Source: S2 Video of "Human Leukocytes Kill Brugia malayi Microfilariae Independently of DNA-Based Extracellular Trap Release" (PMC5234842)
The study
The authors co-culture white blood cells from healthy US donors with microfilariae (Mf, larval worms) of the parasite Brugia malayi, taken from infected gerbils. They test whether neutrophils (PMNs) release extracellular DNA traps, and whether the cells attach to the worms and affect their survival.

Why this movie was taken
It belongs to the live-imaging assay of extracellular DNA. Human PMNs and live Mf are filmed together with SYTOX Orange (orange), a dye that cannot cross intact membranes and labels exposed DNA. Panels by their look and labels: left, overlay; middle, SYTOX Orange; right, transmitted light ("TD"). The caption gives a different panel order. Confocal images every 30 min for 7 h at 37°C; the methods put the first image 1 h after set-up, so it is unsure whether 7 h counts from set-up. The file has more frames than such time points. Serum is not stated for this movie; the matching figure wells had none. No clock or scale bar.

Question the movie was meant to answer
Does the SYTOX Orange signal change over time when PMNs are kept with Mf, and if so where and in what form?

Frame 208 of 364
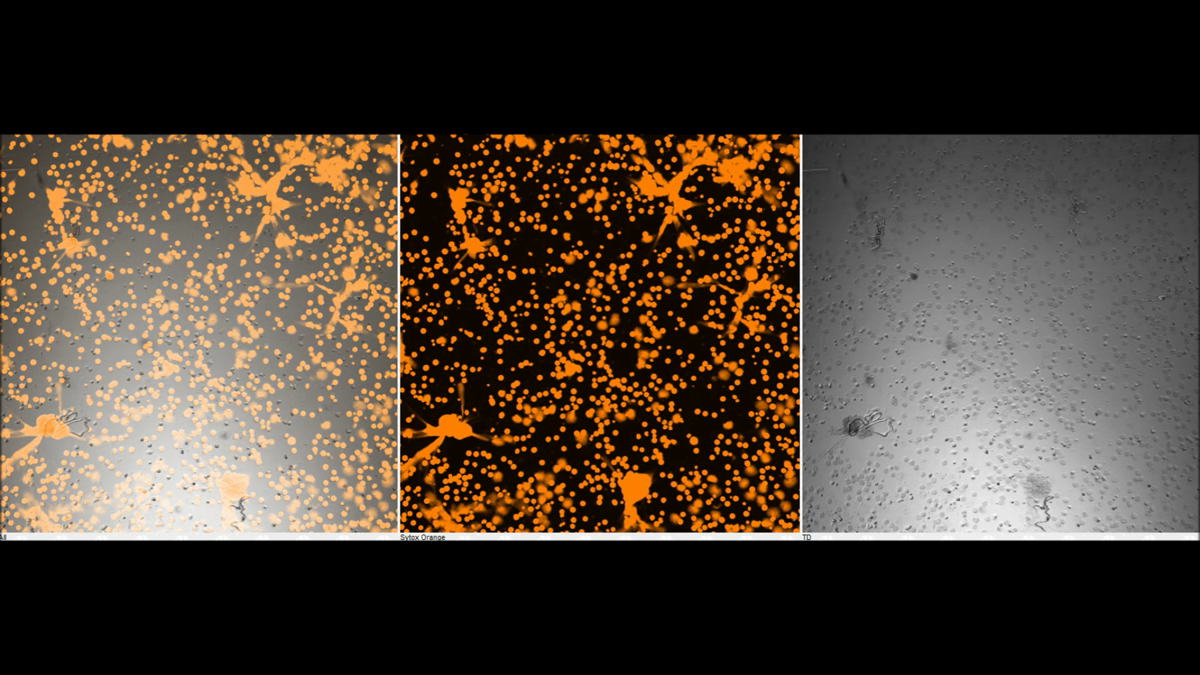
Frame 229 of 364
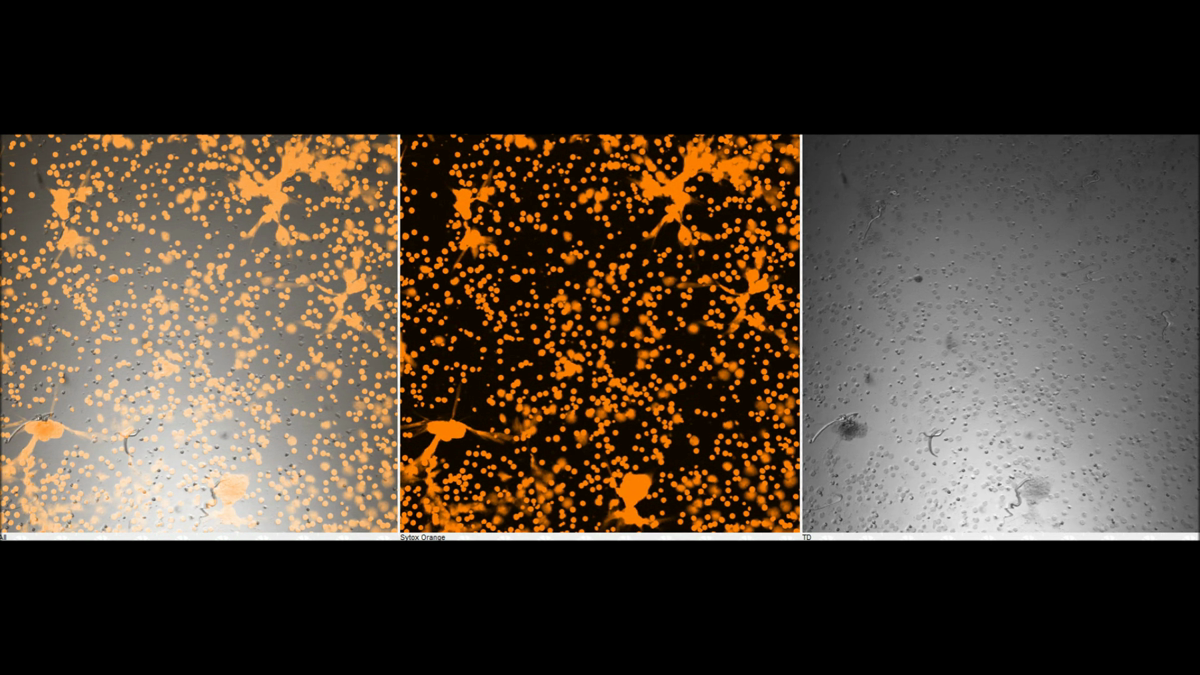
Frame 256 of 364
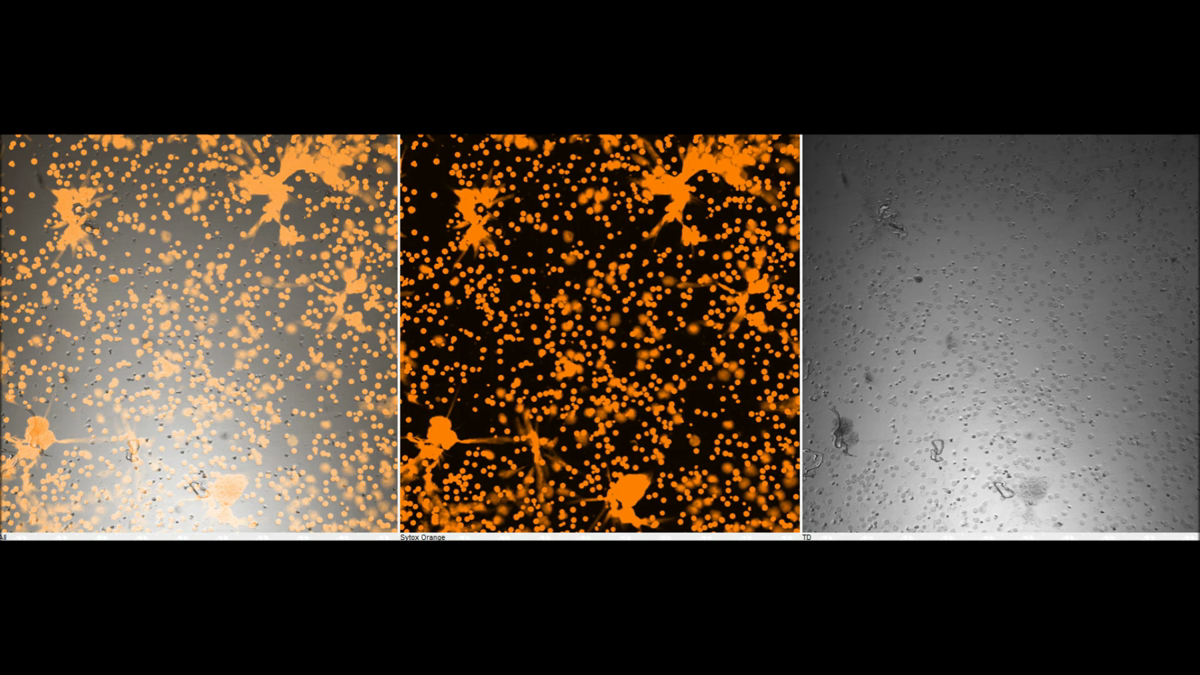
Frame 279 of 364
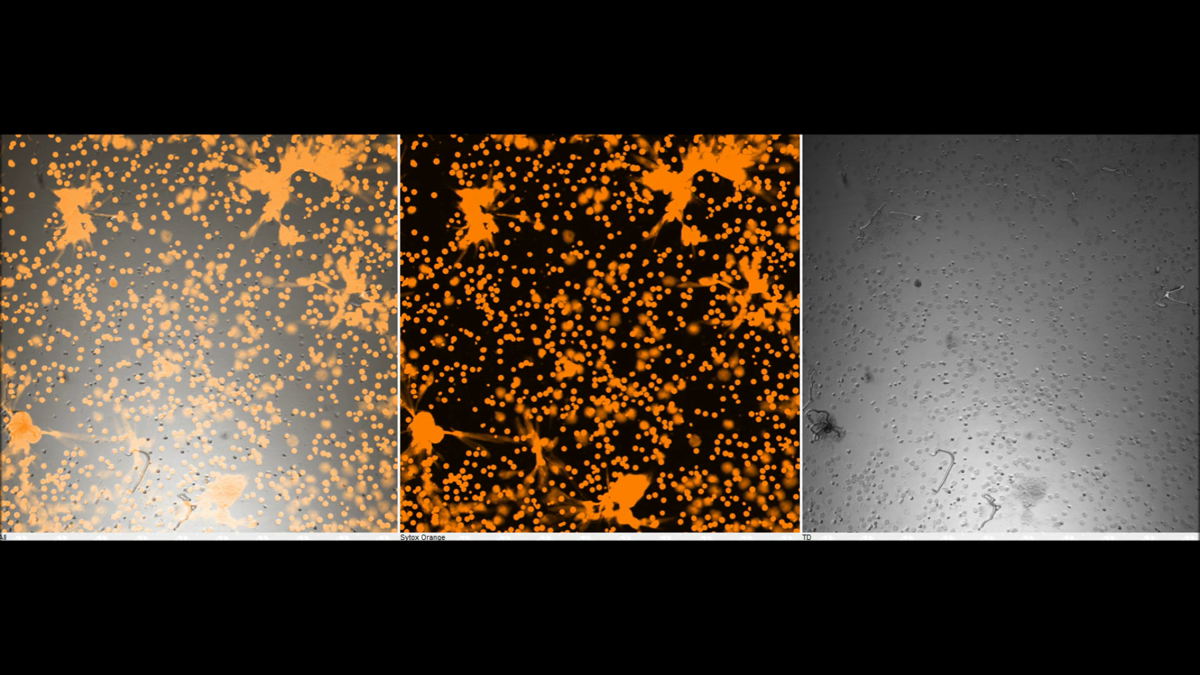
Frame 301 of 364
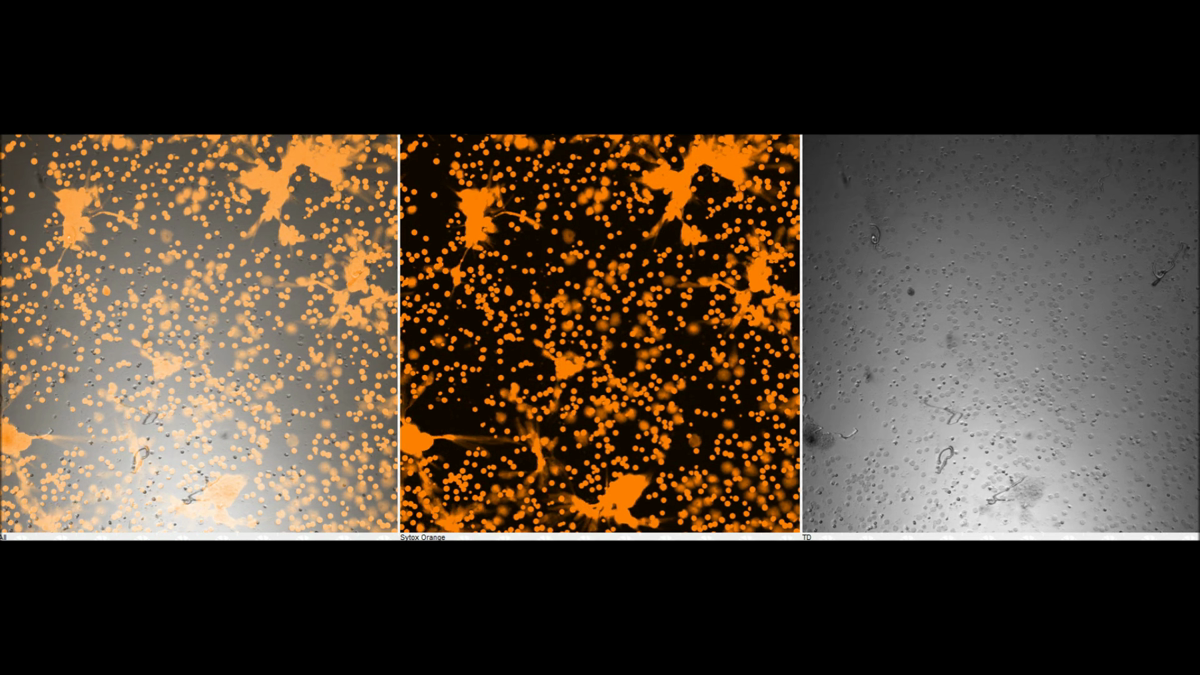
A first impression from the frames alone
Local patches of labelled cells blur before they are gathered into strands: a possible lift-off stage. Seen: the patch that becomes the star by frame 249 already holds blurred, enlarged labelled bodies at frames 218-238, while discs a few cell diameters away stay sharp. Blurred groups also precede the spiky mass at frame 316, the star-shaped mass at frame 331-335 and the smear at frame 352. A whole-field focus drift would blur the sharp neighbours too. Inference: cells detach locally or are lifted by chromatin links too thin or dim to see, and a worm later collapses the lifted patch. If so, an invisible mesh exists before the visible network, and blurring could predict where aggregates form. Swelling in depth or loose DNA clouds could also look blurred.

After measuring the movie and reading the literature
Blurred cells mostly look burst, not lifted
Some dye-labelled human white blood cells turn from sharp discs into soft, wider clouds, and in most of the isolated ones checked (20 of 28) the cell's image underneath kept at least half its detail, which fits DNA spilling out in place better than cells lifting off, though no depth images exist to prove it.

First, what cannot be tested: there is no depth stack and no membrane marker, so whether a soft cell sits higher than before stays unproven.

The blur itself is real and local. The movie holds 30 distinct images with almost no drift. The typical labelled neutrophil stays sharp to the end while a growing minority becomes soft and wide, from about frame 89.

DNA release in place fits this minority best. I followed 28 isolated soft bodies. In 24 a labelled disc was already there earlier, and together they widen from a half-width of 2.4 to 5.0 pixels and then dim, whereas 307 sharp bodies plateau at 2.7. In transmitted light 20 of 28 keep at least half their earlier detail, median 0.72 after noise correction, where blurring the same cells by 1.5 pixels would leave 0.28. About seven, by eye, leave a thin crisp ghost. But eight of 28 lose more than half, against 6 of 103 sharp controls, and across all soft bodies fewer had a spot at the same place earlier (46-54% against 73-79%). Those could be lysed, displaced or lifted. A clipped display prevents a mass balance. I put release at about 75% and lift-off at about 15%.

Blur does not clearly foretell gathering. It precedes gathering in two of the three named patches; the upper one is softest afterwards. Soft bodies are rearranged twice as often in raw counts (13.5% against 6.6%), but they lie in crowded places. The adjusted odds ratio is 1.09 (0.86-1.55). A three-image window gives 1.28 (1.02-1.73) at one threshold and 1.17 (0.78-1.82) at another, and all matched comparisons lean the same way, so a weak effect remains possible. Worm proximity predicts rearrangement in the same model. At gathering the cell pattern often changes too, so worms do seem to move cells or remnants then.

The source paper plots mean signal; the passages found do not discuss soft bodies, but Fig 2A, worm-free Fig 2B and Fig 2C show them. The other movie cannot test this. The nearest published account is PMC5529471, where expelled DNA spreads around the neutrophil and stretches when pulled; PMC6138659 describes swelling and rupture, and PMC5951940 diffuse NETs with filarial larvae.

Verdict: a correct observation, most likely ordinary DNA release; the lift-off reading is not supported, nor strictly excluded.

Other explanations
1) Cells lift off before gathering (first reader): about 15% as the main source. For: 8 of 28 lose detail, positions persist less in the all-body count, and soft bodies are rearranged about twice as often in raw counts; the transmitted-light pattern changes in many gathering events away from detected worms (0.41 v 0.90, 310 events), so cells or remnants do move at gathering. Against: 20 of 28 keep detail, and some show stationary ghosts. Cell rounding before rupture, with a modest height gain, is known (PMC6138659), so a mixed picture is possible.
2) Unseen mesh before the visible network: about 10% as an addition, not exclusive. For: overlapping clouds, a dim sheet visible by img 14 in the star patch, OR 1.28 in one of two three-image tests. Against: one-image adjusted tests are null and the sheet is visible. Clipped 8-bit display cannot exclude a dimmer mesh.
3) Focus drift, compression or saturation: below 5% for the blur, since sharp neighbours stay sharp and drift is at most 0.15 px.
4) Non-NET lysis giving the same cloud: cannot be separated from NETosis here; no marker was imaged in this movie.

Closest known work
Nearest: PMC5529471 (opened, passages): in live imaging expelled DNA spreads around the neutrophil; stretched forms come from flow, moving cells or pipetting. Same: cloud first, stretched when pulled. Differs: no worms doing the pulling. What is left as new is only the setting, plus an unproven cloud-to-strand bias.
PMC6138659 (opened, passages): chromatin swelling, rounding with height gain, rupture, release. Same order; differs in stimulus and scale.
PMC5951940 (opened, passages): Dirofilaria immitis microfilariae induce diffuse and spread NETs in canine PMN. Same: diffuse DNA with filarial larvae; no single-cell time course in the passages read.
PMC5423591 (opened, passages): time-lapse NETosis; with ionomycin, dye-positive cells first, then leakage of stained material, similar to the order here.

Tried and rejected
My first blur control (0.71 kept v 0.25 after 1 px blur) blurred away image noise as well and so exaggerated the contrast; it is replaced by the noise-corrected test (0.72 v 0.49), which is weaker. Softness by edge width alone was contaminated by confluent clusters, replaced by normalised gradient. Total flux as cloud-v-defocus test rejected because the display clips. Whole-population transmitted-light comparison gave small, mixed differences, some against my reading. The 112 unfiltered onsets include strand arrivals and nearby worms (25% within 15 px); the 18 kept are still visibly mixed, so neither set is used as main evidence. Backtracking through peaks lost most bodies. The claim that gathering leaves all cells in place was rejected.

